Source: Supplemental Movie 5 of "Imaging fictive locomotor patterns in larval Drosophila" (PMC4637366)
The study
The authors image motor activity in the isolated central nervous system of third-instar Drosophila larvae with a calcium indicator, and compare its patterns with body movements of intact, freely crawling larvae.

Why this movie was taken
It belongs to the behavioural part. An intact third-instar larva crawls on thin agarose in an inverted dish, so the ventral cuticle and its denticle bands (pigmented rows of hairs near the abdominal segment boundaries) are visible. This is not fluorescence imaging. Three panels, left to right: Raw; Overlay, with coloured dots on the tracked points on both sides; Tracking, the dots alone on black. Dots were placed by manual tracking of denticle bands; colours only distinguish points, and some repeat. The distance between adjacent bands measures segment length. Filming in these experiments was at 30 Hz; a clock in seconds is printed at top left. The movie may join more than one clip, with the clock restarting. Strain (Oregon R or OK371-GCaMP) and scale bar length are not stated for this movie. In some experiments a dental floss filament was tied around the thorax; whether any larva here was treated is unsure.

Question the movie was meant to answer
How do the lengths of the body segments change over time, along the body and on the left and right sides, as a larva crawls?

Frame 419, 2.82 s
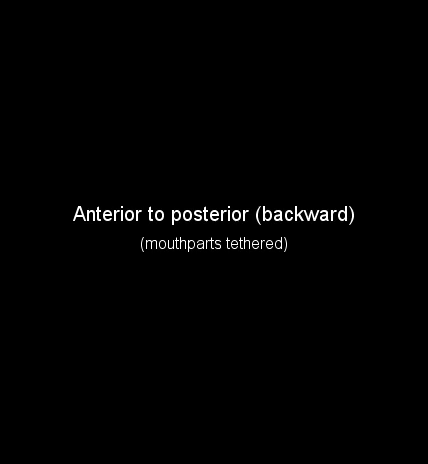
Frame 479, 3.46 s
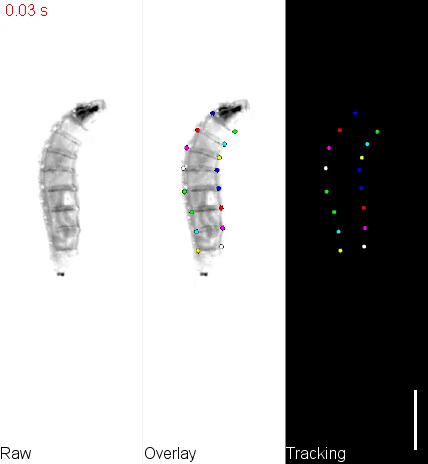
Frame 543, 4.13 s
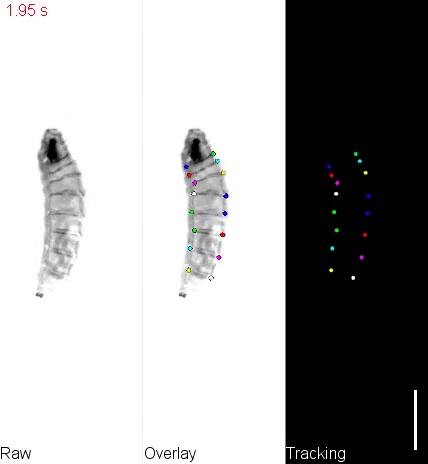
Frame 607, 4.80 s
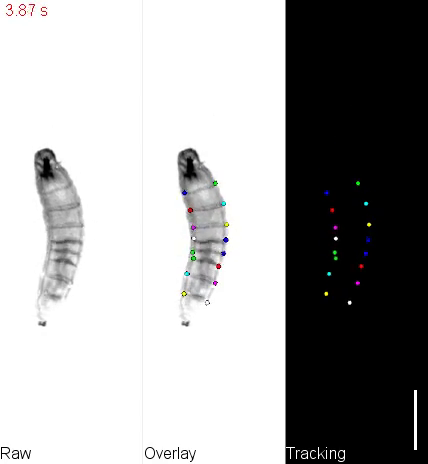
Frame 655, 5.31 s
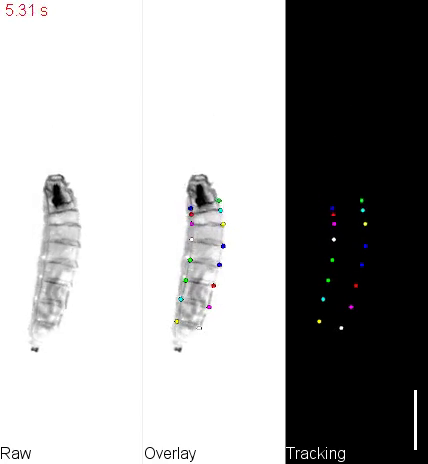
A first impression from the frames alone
The posterior spiracles stay extended in backward strokes but are tucked out of view in every forward stroke. Seen: in every sampled backward frame the dark spiracle pair projects behind a pale tail stalk, including while the tail is stepping (0.99, 2.73, 4.41 s). In the forward clip the spiracles leave ventral view near the end of each wave and reappear after the tail has advanced. Inference: tail lifting or tucking may belong to the forward programme, where the tail must be unhooked and swung, and be omitted or replaced by extension in backward crawling. The comparison is confounded by a different clip, apparent body size, lighting and tether.

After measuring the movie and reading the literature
Tail spiracles tuck forward, and once backward too
In this film one fly larva tucks its tail breathing tubes out of ventral view in 7 of 7 complete forward strides, while a second, tethered larva does so in 1 of 3 backward strides, so tucking is not exclusive to forward crawling and the comparison is too small and confounded to show a directional difference.

The tests this claim most needs, the same untethered animal crawling both ways and a side view, cannot be run on these movies. What follows concerns one forward larva, one tethered backward larva and one further forward larva.

When a larva crawls forward its tail must be released, carried forward and set down. In the forward clip the posterior spiracles disappear from ventral view at that step in 7 of 7 complete strides, for about 0.36-0.48 s each. They vanish before or as the tail starts to swing and return as it lands. That half of the observation is sound, though interlacing makes details uncertain and darkness falls with tail speed.

The other half is wrong as stated. In the tethered backward larva the spiracles stay out through the tail steps of waves 1 and 2, but at that of wave 3 they are nearly covered: darkness falls from 177 at frame 627 to 66 and 71 at 629 and 631, and is 171 by 635. So the count is 1 of 3. Faster tail movement in wave 2 leaves the spiracles sharp, so blur does not explain it. The first reader's sampling missed this brief event.

Nor is full hiding general in forward crawling: in Movie S6 the spiracles pale and recede but remain visible, and Fig. 7D shows them in nearly all panels. Fig. 7E, backward, shows a dark tail tip throughout, which favours some difference of degree.

The simplest account is that the spiracles are covered or tilted when the terminal segments shorten and move. The tucked backward stroke has the shortest tail of the three (15.9 against 20.7 and 22.0 px), and in forward strides the tail is shorter when hidden (median 21.0 against 27.6 px). Against it, the ranges overlap, hiding starts while the tail is still long, the spiracles are visible again near minimum length, and the length measure partly depends on the spiracles themselves. Tilt or lift is therefore probably involved; ventral view shows neither, and the muscle cause is untested. The tether is a strong confound.

The source paper measures A1-A7 only and does not discuss the spiracles in the passages found. The nearest paper opened, PMC11265794, reports terminal processes set down before 28 of 28 forward waves and released as they begin; tail contraction opening the forward stride is also known. I found no comparison of spiracle hiding between directions. What is left as new is small: a description, and a possible bias (7/7 against 1/3) that cannot be settled here. Interest is low.

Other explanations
1. Forward-only programme, omitted backward (first reader's reading): 0.05-0.1. For: 7/7 against 1/3; Fig. 7E. Against: tuck at 629-631; no full tuck in S6 forward.
2. Directional bias of degree or timing (can be true alongside the best account): 0.2-0.3. For: 7/7 against 1/3; forward hiding starts before or with the tail swing, the backward tuck is at the end of its wave. Against: one larva per direction, three backward waves, tether, differing size and posture.
3. Tether, roll or body orientation keeps the stalk extended in the backward clip: 0.4 as a contributor. For: mouthparts tethered, bent body, off-centre stalk. Untested in the same animal.
4. Display artefact (blur, interlacing, saturation): under 0.1 as main cause. For: forward darkness falls with speed (r = -0.58). Against: a grey patch remains under a well-defined tail outline in the forward frames; the backward tuck is not at peak speed. Saturation makes the backward stalk look pale.
5. Wave-3 event is a one-off withdrawal or slip, not part of the stroke: 0.25. It coincides with the tail step, but n = 1.

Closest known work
Nearest: PMC11265794 (ground reaction forces, eLife 2024; opened). Two posterior cuticular processes and the A8 protopodium form a tripod before 28 of 28 forward waves and are released as peristalsis begins; a panel also gives the percentage for backward waves (value not readable in the text). Same: terminal structures cycle with forward waves. Differs: substrate contact, not spiracle visibility. Left as new: only the description of spiracle hiding in forward strides and one hiding in a backward stride.
PMC4959844 (eLife 2016; opened) reviews Heckscher 2012 (not opened): tail muscles contract in the visceral piston phase and segments lift when they contract. Same: tail contraction starting the stride. Differs: no spiracles, backward not modelled.
PMC10409504 (eLife 2023; opened): interwave phase and tail contraction; crawling kinematics read were forward.
PMC9958210 (opened): tracks posterior spiracles in forward strides as position markers; no tucking in the passages read.
PMC3616270, PMC6994239, PMC6572865, PMC9199175: opened; segment timing, circuits or forward kinematics; no spiracle account in the passages read.

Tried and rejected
First terminal crop locked onto the last denticle bands of the pale backward tail; redone. First dot detection picked up the panel label; fixed. Percentile threshold gave false backward episodes, rejected by viewing. Blur rejected for the backward tuck, not fully for the forward clip. Tail shortening as sole cause tested and found insufficient: ranges overlap and spiracles reappear near minimum length. S6 has no backward waves among the frames viewed.

